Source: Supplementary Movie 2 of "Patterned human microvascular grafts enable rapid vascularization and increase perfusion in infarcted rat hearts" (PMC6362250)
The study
The authors build small vessels in collagen gel from endothelial cells derived from human embryonic stem cells (RUES2 line). Cells are seeded along the walls of a moulded grid of microchannels, with or without more endothelial cells in the surrounding gel, and cultured under gravity-driven flow. The authors study vessel remodelling and flow in vitro, then implant constructs on infarcted rat hearts.

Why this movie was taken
It is part of the in vitro perfusion tests. Red fluorescent beads, 1 µm in diameter, in PBS are perfused from the vessel inlet, so red marks where beads are. By the methods, in vitro constructs were cultured for 4 or 7 days, fixed, stained and imaged before bead perfusion; bead series were taken at ×10 on a wide-field microscope with no delay between frames. Patterned channels are over 100 µm wide. It is not stated whether this construct had cells in the gel, or its culture time. Single panel; no frame interval or scale bar given.

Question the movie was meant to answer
Where do beads go after entering the device, and which parts of the construct, patterned channels or endothelial sprouts from them, can be perfused?

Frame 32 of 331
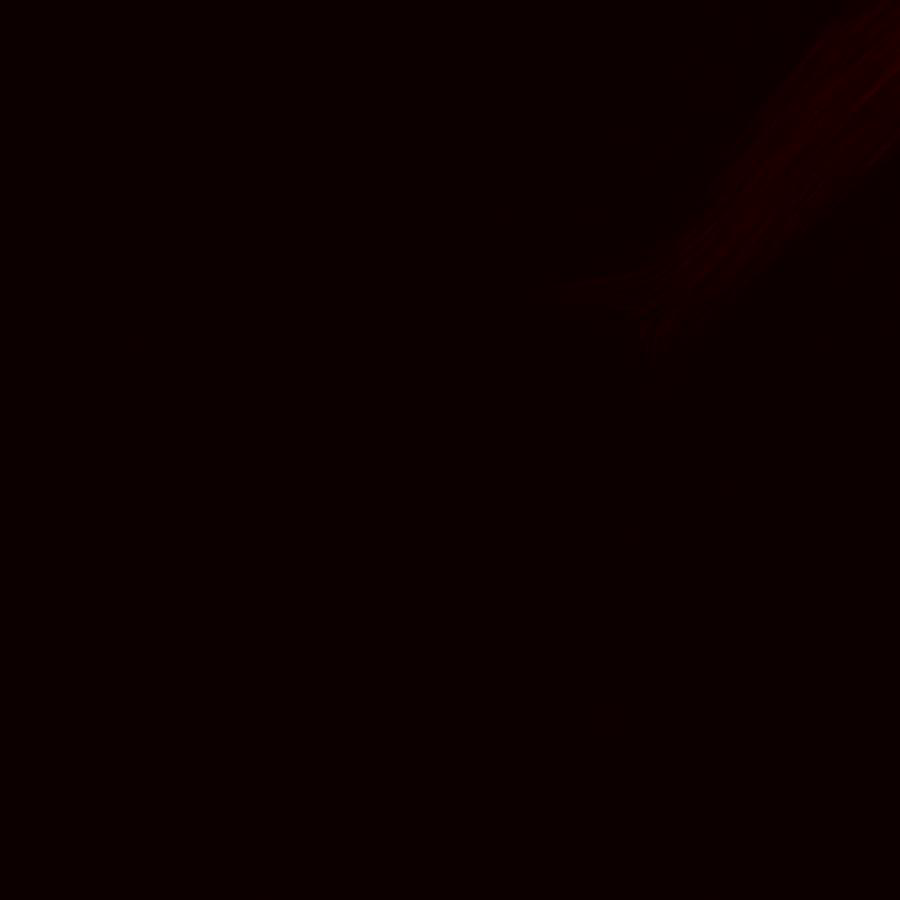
The system is a small human vessel network in collagen gel: endothelial cells derived from embryonic stem cells line patterned channels over 100 µm wide and can send sprouts into the surrounding matrix. In living culture, flow through the lumens delivers medium and exerts shear on the endothelium. By the methods the cells here are already fixed, so the construct is a passive conduit, and the test is of its plumbing. A 1 µm bead, smaller than a red cell, can enter a sprout only if its lumen is open and joined to the channel, and will be carried through it only if fluid has a way out. Only beads are visible, so unperfused channels, sprouts and gel all stay dark.

At this moment perfusion has reached only part of the network. Beads fill one broad, straight segment, almost certainly a patterned channel, as parallel streaks along its axis, as expected of ordered laminar flow blurred during exposure. At its end the streaks diverge into two short, fading branches, so the stream is probably dividing at a junction, with the bead front just entering the daughter channels. The region beyond, including the close-up, holds no clear bead signal: it is either not yet reached or not connected, and one frame cannot tell which.

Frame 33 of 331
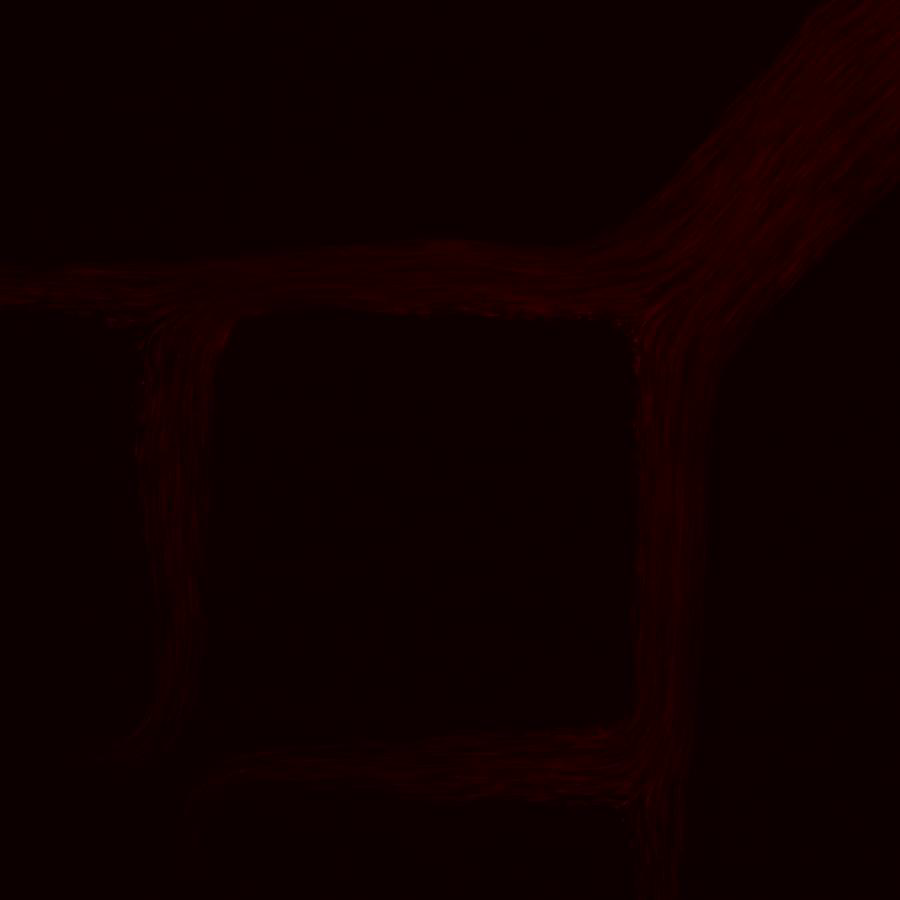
The bead front has run through a full loop of the patterned grid within one frame, so the dark region beyond the first junction was connected and simply not yet reached. The inlet stream splits at the gel corner into two daughter channels, and each splits again, sending beads onward and along another side of the square of collagen. The streaks bend smoothly without crossing, as expected of laminar flow.

At the opposite corner the two streams arrive but do not merge: each narrows and turns away into a different outgoing channel, leaving a dark gap. Opposing streams with similar pressures probably meet there, with slow, bead-free fluid between them. The tapered tips fit a front led by its fast core. Shorter, dot-like signals along the inner walls suggest slow or adhering beads near the endothelial lining.

No sprout is visibly filled and the gel stays dark, so there is no obvious bead leak so far.

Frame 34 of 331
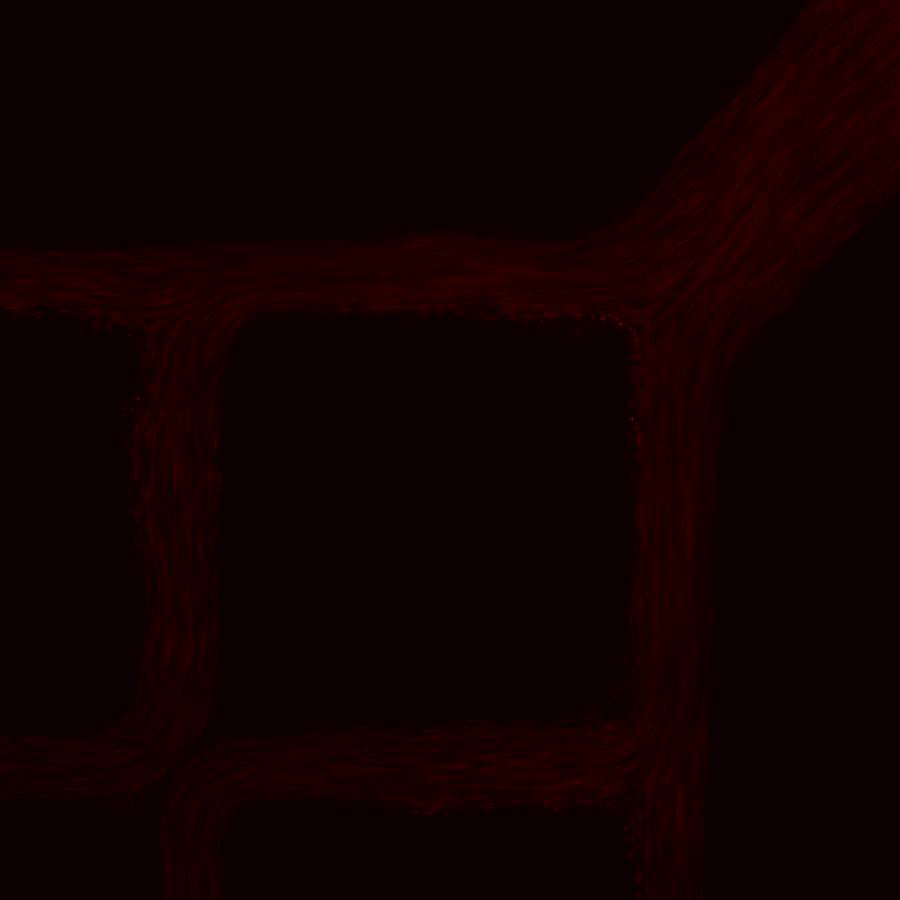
Beads now run along all four patterned channels around the gel square and occupy most of each lumen, and both outgoing channels past the far corner carry them to the edge of the view. The tapered tips of the last frame have broadened into streaks about four-fifths to nine-tenths as wide as the lumen, as expected when slower fluid near the endothelium lags behind the fast core and has not yet brought its beads everywhere.

At the far corner the two streams still do not cross. The dark gap has shrunk to a thin diagonal line, with one stream turning to each side, which supports the idea of opposing streams meeting. The line is probably the dividing streamline, where near-stagnant fluid is the last to receive beads; laminar flow gives little mixing across it.

The channel edges look bumpy, and a few bead dots sit just outside one wall. These could be beads entering a wall recess or sprout opening, or adhering there; no sprout is visibly perfused yet, and the gel remains dark.

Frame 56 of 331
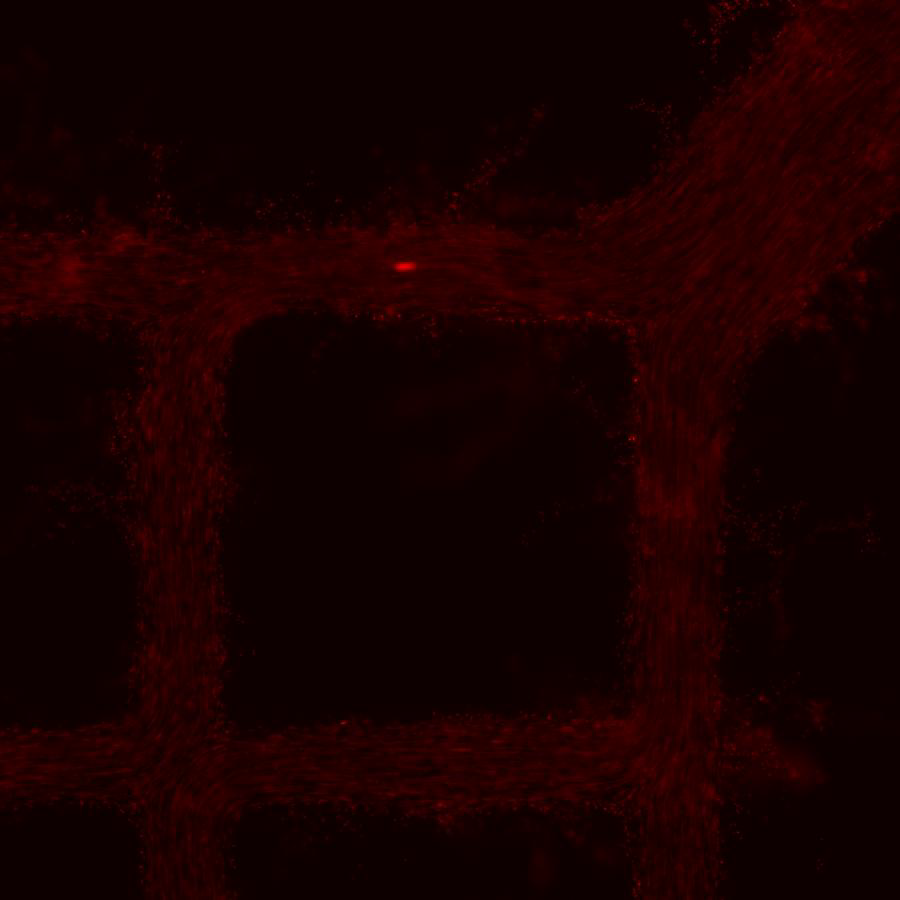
The sprouts have begun to take up beads, so some are open lumens continuous with the patterned channels. Dotted, sometimes branching tracks now leave the channel walls. In the oblique sprout beside the inlet junction, longer than a channel is wide, the leading beads cover most of its length by about frame 46, ten frames after entry, and then stop near its end. They advance about a seventh of a channel width per frame, whereas the bright clump in the upper daughter channel covers about three, so flow in the sprout is roughly twenty times slower.

Brownian motion would probably be too slow to carry 1 µm beads this far, so fluid is probably drawing them in, leaving through connected sprouts or seeping into the collagen. The narrow tracks argue against general leakage, though local tears cannot be excluded.

Within the gel square a faint forked haze spreads from the upper daughter channel near the junction, starting about frame 35, and outlines both arms by about 44-50. It is probably an out-of-focus branched sprout fed from that channel; a separate dotted track from the other daughter channel approaches its base slightly later.

The dividing line at the far corner has filled in. The channel streaks are about a third shorter than at first arrival, so the initial surge has probably eased.

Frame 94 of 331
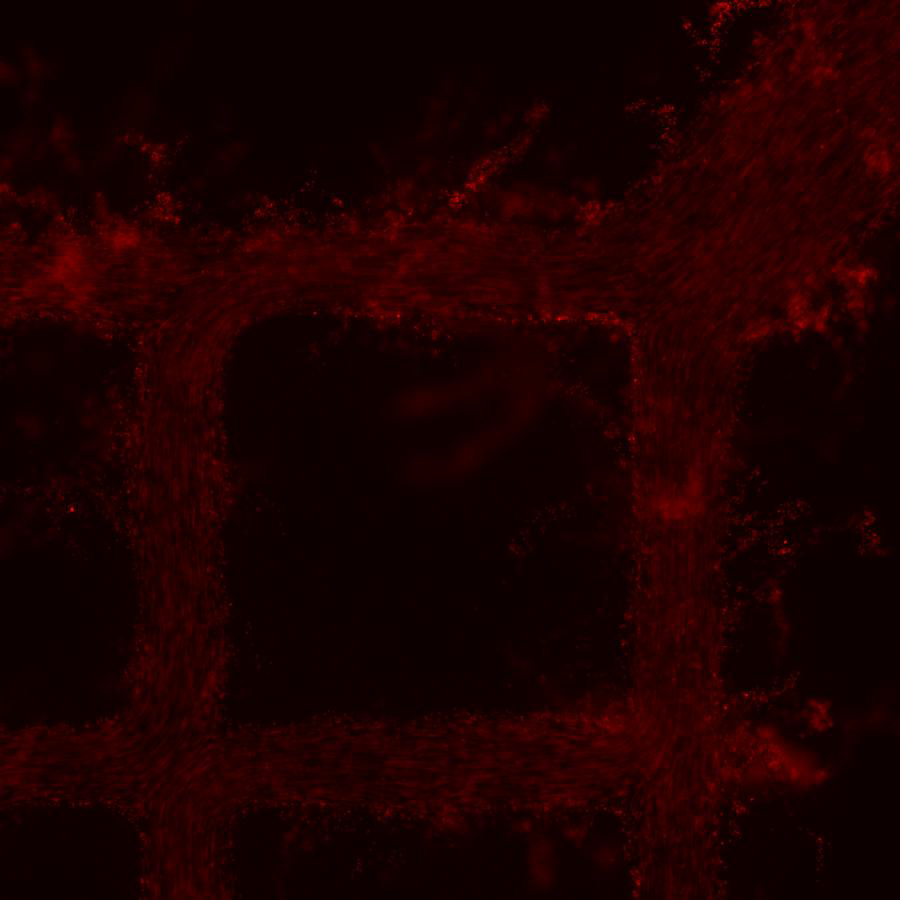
The patterned channels carry a nearly steady flow while the sprouts keep collecting beads. One bright clump can be followed frame by frame from the inlet, down the side daughter channel, along the lower channel and round the far corner into the downward outlet (75-85). An earlier clump came round the other way and left by the opposite outlet (60-63), so the streams still part at that corner although beads fill it.

The oblique sprout fills in as a narrow tube but ends almost where it did before, while fainter branches appear beside it. Beads still move within side tracks: in the distal oblique sprout, and in the dotted track reaching the forked sprout, individual ones drift away from the channel and slow as they go. In another track inside the gel square, a bead or two creeps on beyond the packed part. Fluid is therefore still moving into these lumens. Slowing toward the end fits a blind branch losing fluid through its wall into collagen, though widening, or a path turning out of the focal plane, could add to it. Uptake by the fixed cells is not expected.

Clusters also grow along the inlet's outer wall, and dots thicken along the channel edges, probably where beads lodge in sprout mouths or adhere to the lining. The forked sprout brightens. The surrounding gel remains largely dark, so entry still follows discrete paths.

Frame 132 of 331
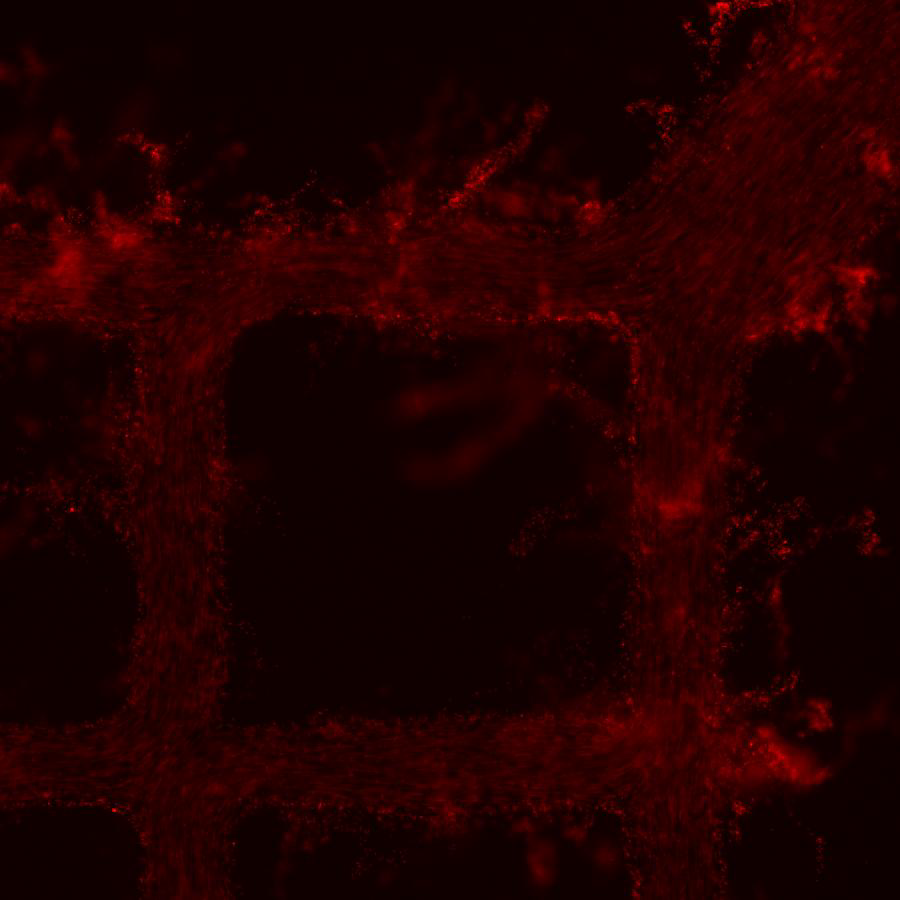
The sprouts keep loading mainly along paths already open, with only a little new reach. The oblique sprout brightens but keeps nearly the same end, and beads in its outer part still drift outward ever more slowly, which favours slow seepage over brisk through-flow. In the track inside the gel square the lone leading bead slows to a stop, marking a narrow continuation that few beads have entered.

The forked structure is clearer. The dotted track from the side daughter channel now meets its base, with beads moving along it toward the fork and stalling about where the two meet. The fork had filled first from the upper daughter channel, so these may be two sprouts joined to different channels, or two that only overlap in depth. Either way the central gel is not wholly unperfused.

Beads also accumulate on the channel surfaces. A patch in the side daughter channel brightens without moving, and a faint band crosses the upper channel against the flow direction; these are probably deposits on the roof or floor, or sprouts above or below. The patch has a curved outline open toward the inlet, with an arm reaching the outer wall. Beads also line more of the gel corner where the inlet stream divides, probably because near-wall flow is slow there. A clump crosses the grid from inlet to outlet within four frames (126-129), so these deposits do not block the channels.

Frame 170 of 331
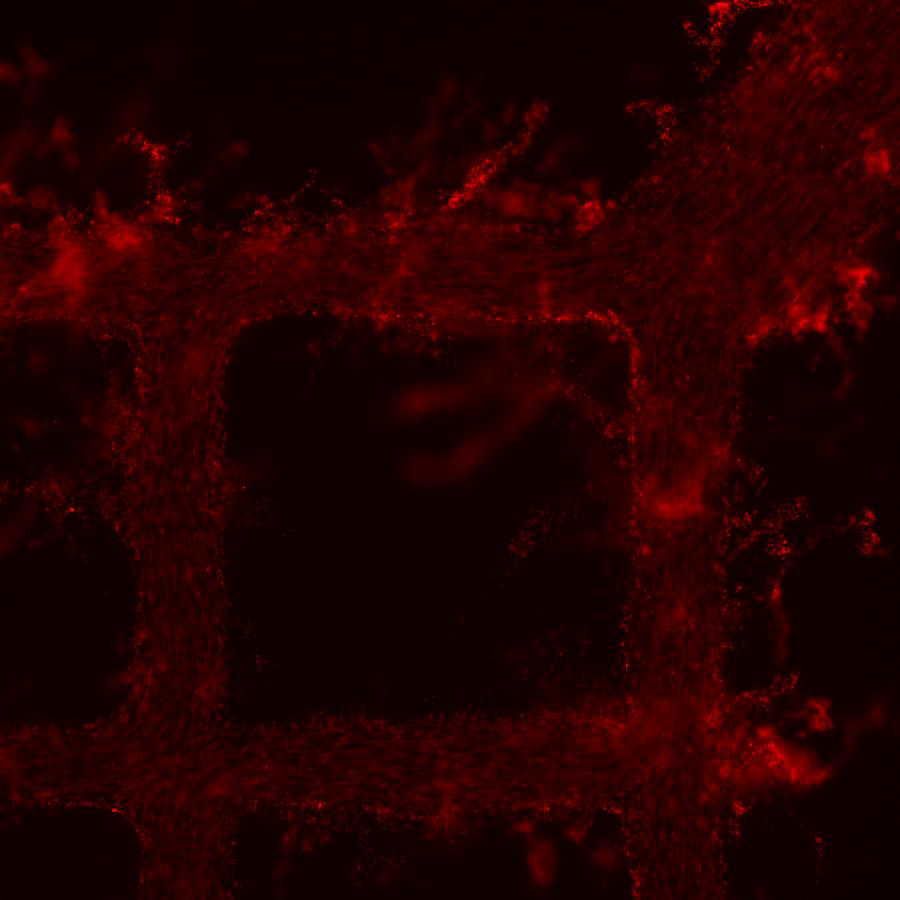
The network has settled into slow loading: flow continues through the patterned channels while beads build up where they are held. The clearest gain on the walls is on the gel corner facing the inlet, where separate dots have merged into a nearly continuous line that reaches further down the daughter channel. The stream splits there, so fluid moves toward the wall and slows, which probably favours beads touching and sticking to the lining. The fixed patch further down this channel has also brightened, together with its arm toward the outer wall, strengthening the case for a deposit or a loaded sprout on the roof or floor. Streaks still pass both sites, so neither visibly blocks the channel.

The sprouts gain signal but hardly any reach. Faint branches beside the oblique sprout brighten, and beyond the daughter channel's outer wall the thin track leading to distant bead clusters is better filled. Beads still enter: in the outer half of the oblique sprout they move away from the channel at a few hundredths of a channel width per frame and fade to near rest at its end. In the track inside the gel square, more beads pass the packed part and start along the narrow continuation. The flow in these lumens is therefore slow but not zero. No bead visibly passes through a sprout to another channel, so seepage with retention remains likelier than circulation. Most of the gel stays dark.

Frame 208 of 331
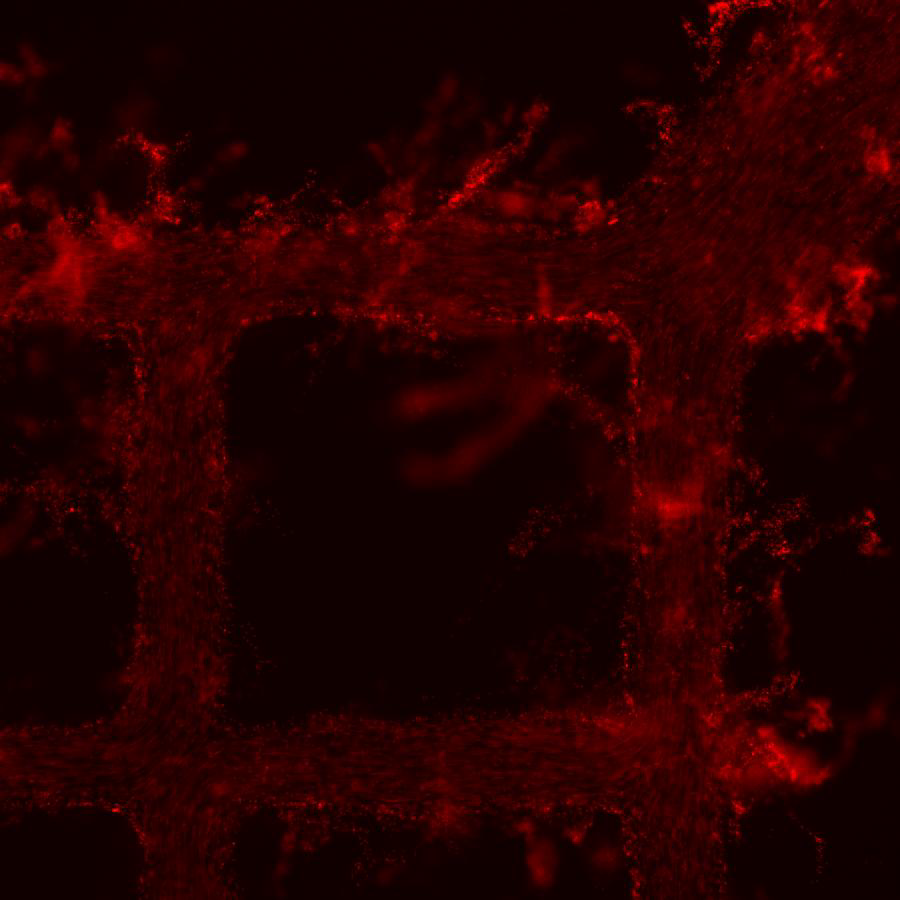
The perfused network goes on loading at a slowing pace: the patterned channels still carry flow, and bead signal outside them rises by roughly 15% over this interval, while almost no new paths open. The fine streaks in the inlet and both daughter channels keep rearranging and still bend smoothly around the gel corner. The bead line on that corner, the oblique sprout and the forked sprout keep their positions but brighten.

Fluid still enters the side branches. A bright bead group moves along the dotted track toward the forked sprout from about frame 175, slowing steadily as it nears the fork, and beads in the oblique sprout likewise decelerate outward. In the gel square the narrow continuation beyond one packed track now carries a line of beads advancing about a hundredth of a channel width per frame. Deceleration toward the ends favours blind or nearly closed branches that lose fluid through their walls. The slower gain could mean that packed beads now resist entry.

The fixed patch in the daughter channel keeps brightening with the same curved outline, including the arm to the outer wall, so it is a lasting deposit or out-of-plane sprout, although passing beads make it flicker. The gel between sprouts stays dark, giving no sign of spreading bead leakage.

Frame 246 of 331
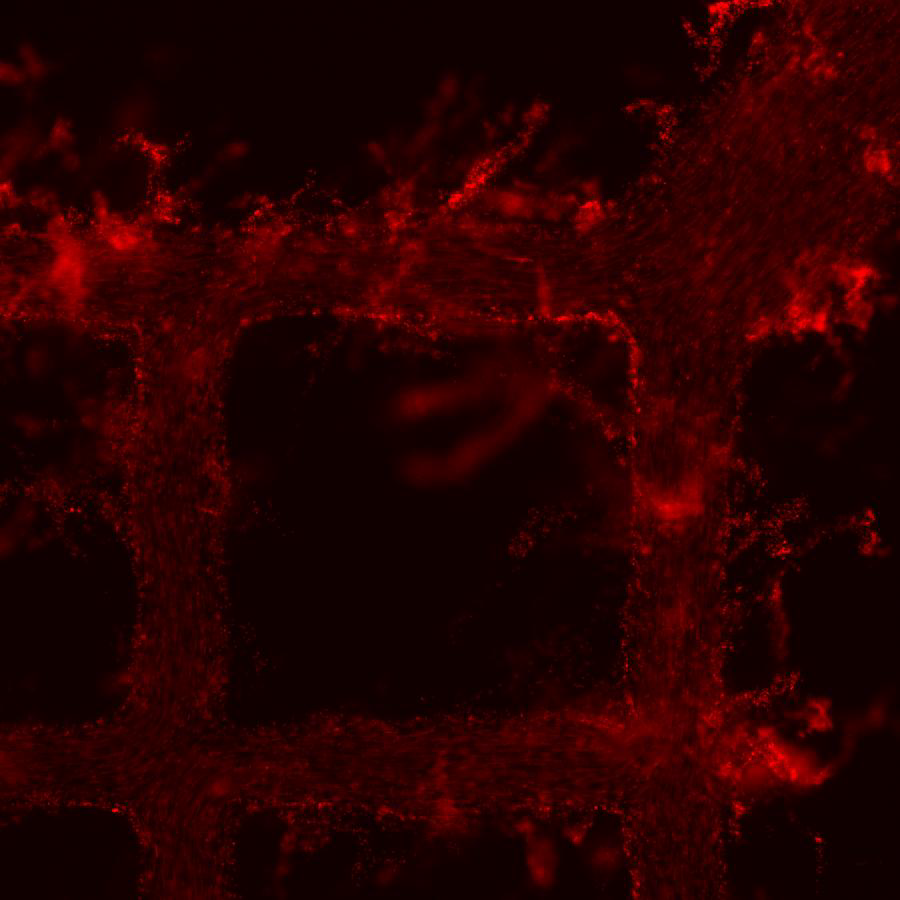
The network still loads slowly while beads pass freely through the patterned channels. Bead signal outside the channels rises by about a tenth, mostly in branches already filled. In the upper daughter channel a short bright streak lies along the flow near the faint fixed band. It is a passing bead clump: one frame earlier a streak lay in the inlet, and this one has covered about four channel widths since. Another clump came down the far side channel earlier in the interval and left by the outlet on its own side (213-216), so the streams still divide at the far corner.

The oblique sprout, the forked sprout and the clusters beyond the outer walls keep their outlines. Within them beads still arrive and slow: the group in the dotted track beside the fork comes nearly to rest, and beads creep along the narrow continuation of the track inside the gel square, extending its filled part slightly. Continued entry with no visible exit strengthens the case for blind or nearly closed branches drained by slow seepage, though a slow outlet out of focus cannot be excluded.

The fixed patch in the other daughter channel keeps its shallow curve open toward the inlet and goes on brightening steadily beneath the flicker of passing beads, so beads are still being added there. The dark gel still gives no sign of widespread leakage.

